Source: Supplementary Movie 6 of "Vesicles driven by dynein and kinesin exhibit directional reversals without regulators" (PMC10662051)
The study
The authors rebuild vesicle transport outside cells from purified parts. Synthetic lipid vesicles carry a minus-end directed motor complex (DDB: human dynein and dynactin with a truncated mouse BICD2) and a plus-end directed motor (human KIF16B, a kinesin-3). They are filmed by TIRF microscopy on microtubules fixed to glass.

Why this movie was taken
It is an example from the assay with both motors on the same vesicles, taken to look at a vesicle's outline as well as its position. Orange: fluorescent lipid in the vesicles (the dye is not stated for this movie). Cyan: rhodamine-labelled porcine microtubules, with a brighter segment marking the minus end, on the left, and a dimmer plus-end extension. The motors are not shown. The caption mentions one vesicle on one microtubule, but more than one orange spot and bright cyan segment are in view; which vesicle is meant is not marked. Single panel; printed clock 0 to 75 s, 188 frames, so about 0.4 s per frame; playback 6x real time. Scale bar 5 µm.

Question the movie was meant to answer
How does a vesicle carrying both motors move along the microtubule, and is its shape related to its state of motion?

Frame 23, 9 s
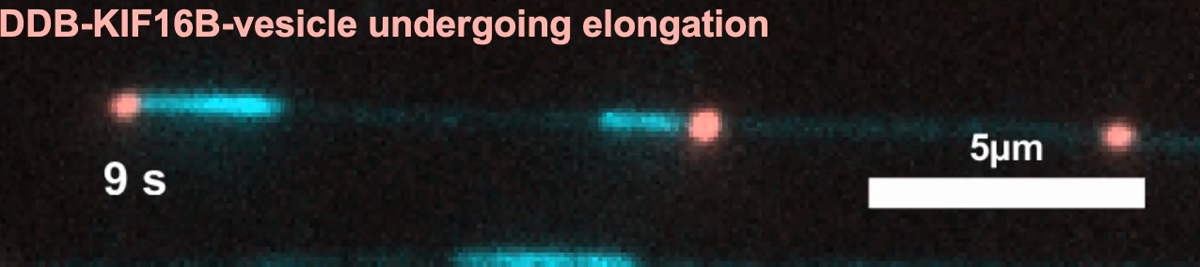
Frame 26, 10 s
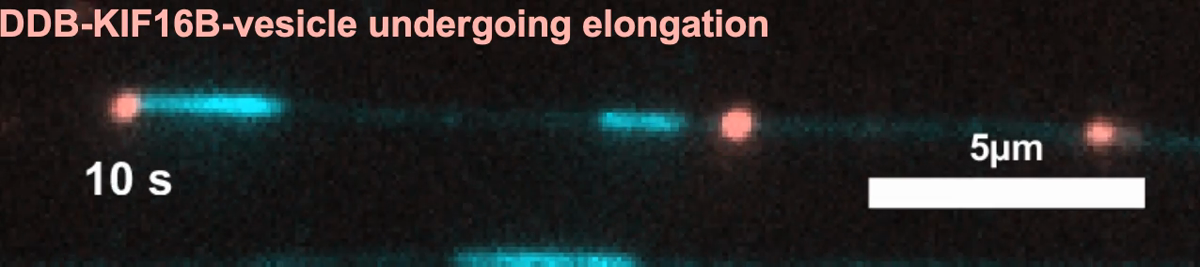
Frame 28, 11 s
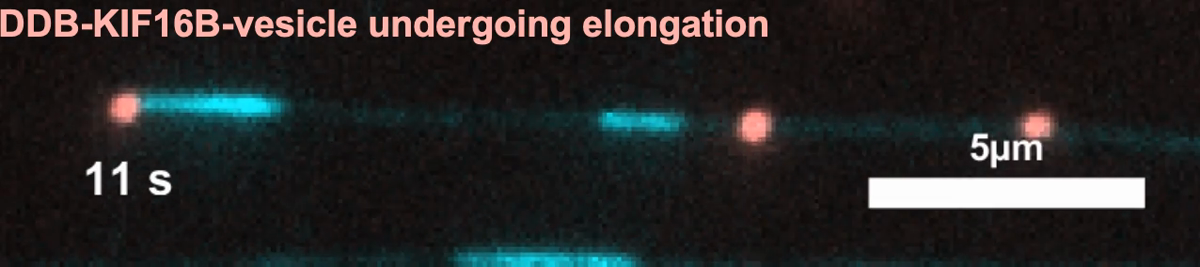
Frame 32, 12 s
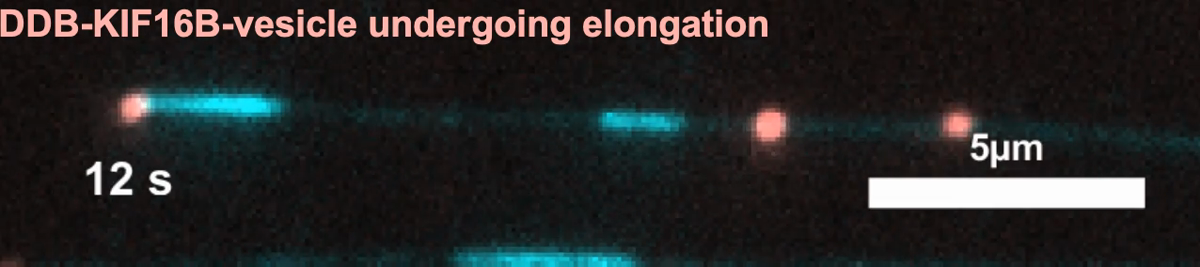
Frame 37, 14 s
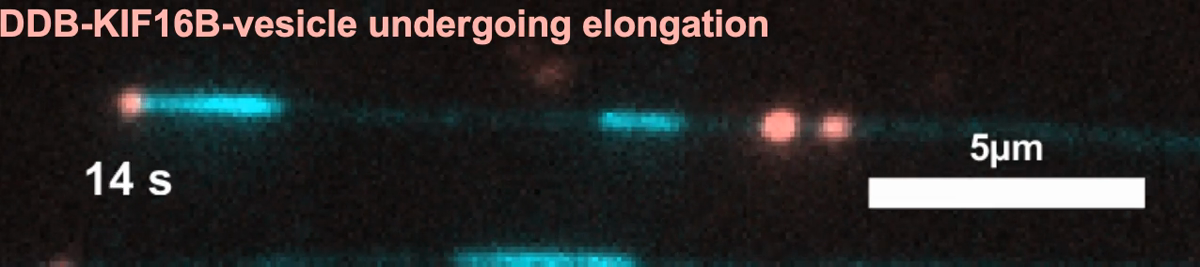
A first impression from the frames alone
The holding edge recoils before or as the vesicle departs, in either direction. Frames: before the plus-end run at 8 s the minus-end edge catches up. At 26-28 s and 58.6-59.8 s the plus-end edge draws in before minus-end displacement. At about 38 s the edge retracts with almost no travel. The edge that yields is the one opposite the coming motion. Inference: detachment of the losing team is the trigger, and edge recoil would predict both when and which way the vesicle leaves. This would make membrane shape a readout of force balance without labelled motors.

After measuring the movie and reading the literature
Stretched vesicle shortens as it departs
One vesicle hauled by two opposing kinds of motor shortens as it moves off in all four events named, but its rear edge clearly moves first in only one of the four, and edge movement forecast direction little or no better than always guessing the direction it was already drifting.

First, what could not be tested or failed. Motors are unlabelled, so loss of motors at an edge cannot be tested. Rear-edge-first was clear in only 1 of 4 named events. The direction forecast was not clearly better than the drift already under way. All of it rests on one vesicle.

A synthetic vesicle carrying dynein and a kinesin pauses, becomes oval along its track, and later moves off. The claim was that the edge opposite to the coming motion recoils first, so shape would tell when and which way it leaves.

I tracked both edges. The shortening is seen in 4 of 4 named events, and the outline rounds up without losing height. The order is mostly not as claimed. At 8 s the minus edge first stretches 81 nm outward, then both edges start in the same frame. At 59-60 s both creep together and jump together; by the smallest measure the front even leads. At 38 s both step in one frame at the tracking threshold, but at the highest threshold the rear leads by 0.7 s; the centre moves 110 nm, so it is not retraction without travel. At 26-28 s the plus edge leads, 225 nm against 79 nm, by 0.1 to 0.9 s depending on threshold. An unlisted event near 41 s (frames 103-105) looks similar, but interference hides what follows. Across the pause, two lag measures lean one frame towards rear-first.

Much of the pattern is geometry: a body that shortens while travelling brings its rear further than its front. A rendered spot that shortens symmetrically as it starts gives the same asymmetry, and so does one that dims in a clipped display.

The edge rule was right in 16 of 19 shortening frames, and between 7 of 9 and 18 of 20 with other settings; always guessing "minus" is right in 80-85%. The minus edge yielded only once.

In Movie 5, 0 of 3 clean departures showed a lead above one frame; 2 of 3 showed sub-frame leads. Four kinesin-only departures ranged from -0.24 to +0.18 s, which overlaps.

Fig. 4d appears to plot this vesicle, with elongation falling at the same events, and calls the pulses elongation and relaxation; Supplementary Fig. 5 gives more vesicles; the discussion lets single-motor detachment begin a run. The two edges are not separated there. A faster rear tip during shortening is published for mitochondria (PMC6013701). Soppina 2009 could not be opened.

I conclude that relaxation at departure is real and in the source; recoil as trigger or predictor is not supported here, though not excluded. Unclipped images at 10 frames per second of many vesicles, both motors labelled, scored blind, would decide.

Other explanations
1) The losing team detaches first and recoil triggers departure (first reader). For: B, E, C at some thresholds, the 81 nm outward stretch of the minus edge before A, one-frame asymmetry. Against: A and D, front-first values in D at 60 nm, no forecast clearly above baseline. Untestable here: motors unlabelled. 0.15.
2) Display effect: cores are clipped and clipped total intensity falls with width (287->234 A, 280->235 B, 248->197 D); simulated dimming alone gives the same edge pattern. Against: height does not fall and the outline visibly rounds. As sole cause 0.09; as contributor not excluded.
3) Two overlapping vesicles: neighbours touch at 14-16 s and 43 s, but not visibly at 5-8 s or 24-28 s. 0.04.
4) Inching of a minus-drifting body: the minus edge advances more in lengthening at frames 71-77 and 123-135, though at frames 41-57 lengthening is at the plus edge (+152 against +30 nm). Compatible with the best explanation. 0.04 alone.

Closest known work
PMC10662051 (source, opened): the same shortening and force-balance reading; no edge timing. PMC6013701 (opened): rod mitochondria in Xenopus melanophores, both tips tracked, about 80% shorten in minus-end runs, rear tip about 30% faster; ascribed to dynein load sharing, not release of opponents, and minus-end runs only. Nearest edge-resolved precedent. PMC7710357 (passages opened): places kinesins at front or rear of Rab6 vesicles; no outline. Soppina 2009 (PMC2770008, not in the open collection) and Gennerich and Schild 2006 (named in the review file, not opened) may describe stretch and release before reversal; unchecked. Left as new: only the order of the two edges at departure on a purified two-motor vesicle, which is not established here.

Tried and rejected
Tests the claim needs: (i) edge order at departures: run, rear clearly first in 1 of 4; (ii) direction forecast against drift: run, not clearly above baseline; (iii) absence with one motor type: run on 4 departures, too weak to separate; (iv) motor loss at the yielding edge: cannot be run, motors not shown; (v) finer time steps and unclipped images: not available; (vi) repeating the lag analysis without B: not run.
Forecast, shortening frames in the pause: 16/19, 15/18, 18/20 at the loosest cut; 12/14, 11/13, 13/14; 7/9, 7/9, 9/10 at the strictest; always "minus" gives 77/96, 81/96, 82/96 (80-85%). Some are a few points above baseline, some below; no formal test; the minus edge yielded once.
First edge run used the wrong rows. Discarded tracks: Movie 4 x236 had rear-first lags of -0.59 to -1.36 s with kinesin alone but no steady baseline; Movie 5 x942 (+0.98 to +3.21 s) and x668 (+0.31 to +2.65 s) met neighbours; Movie 5 x775 jumped to its neighbour; Movie 3 x474, x480, x945 lost. No frozen or repeated frames.

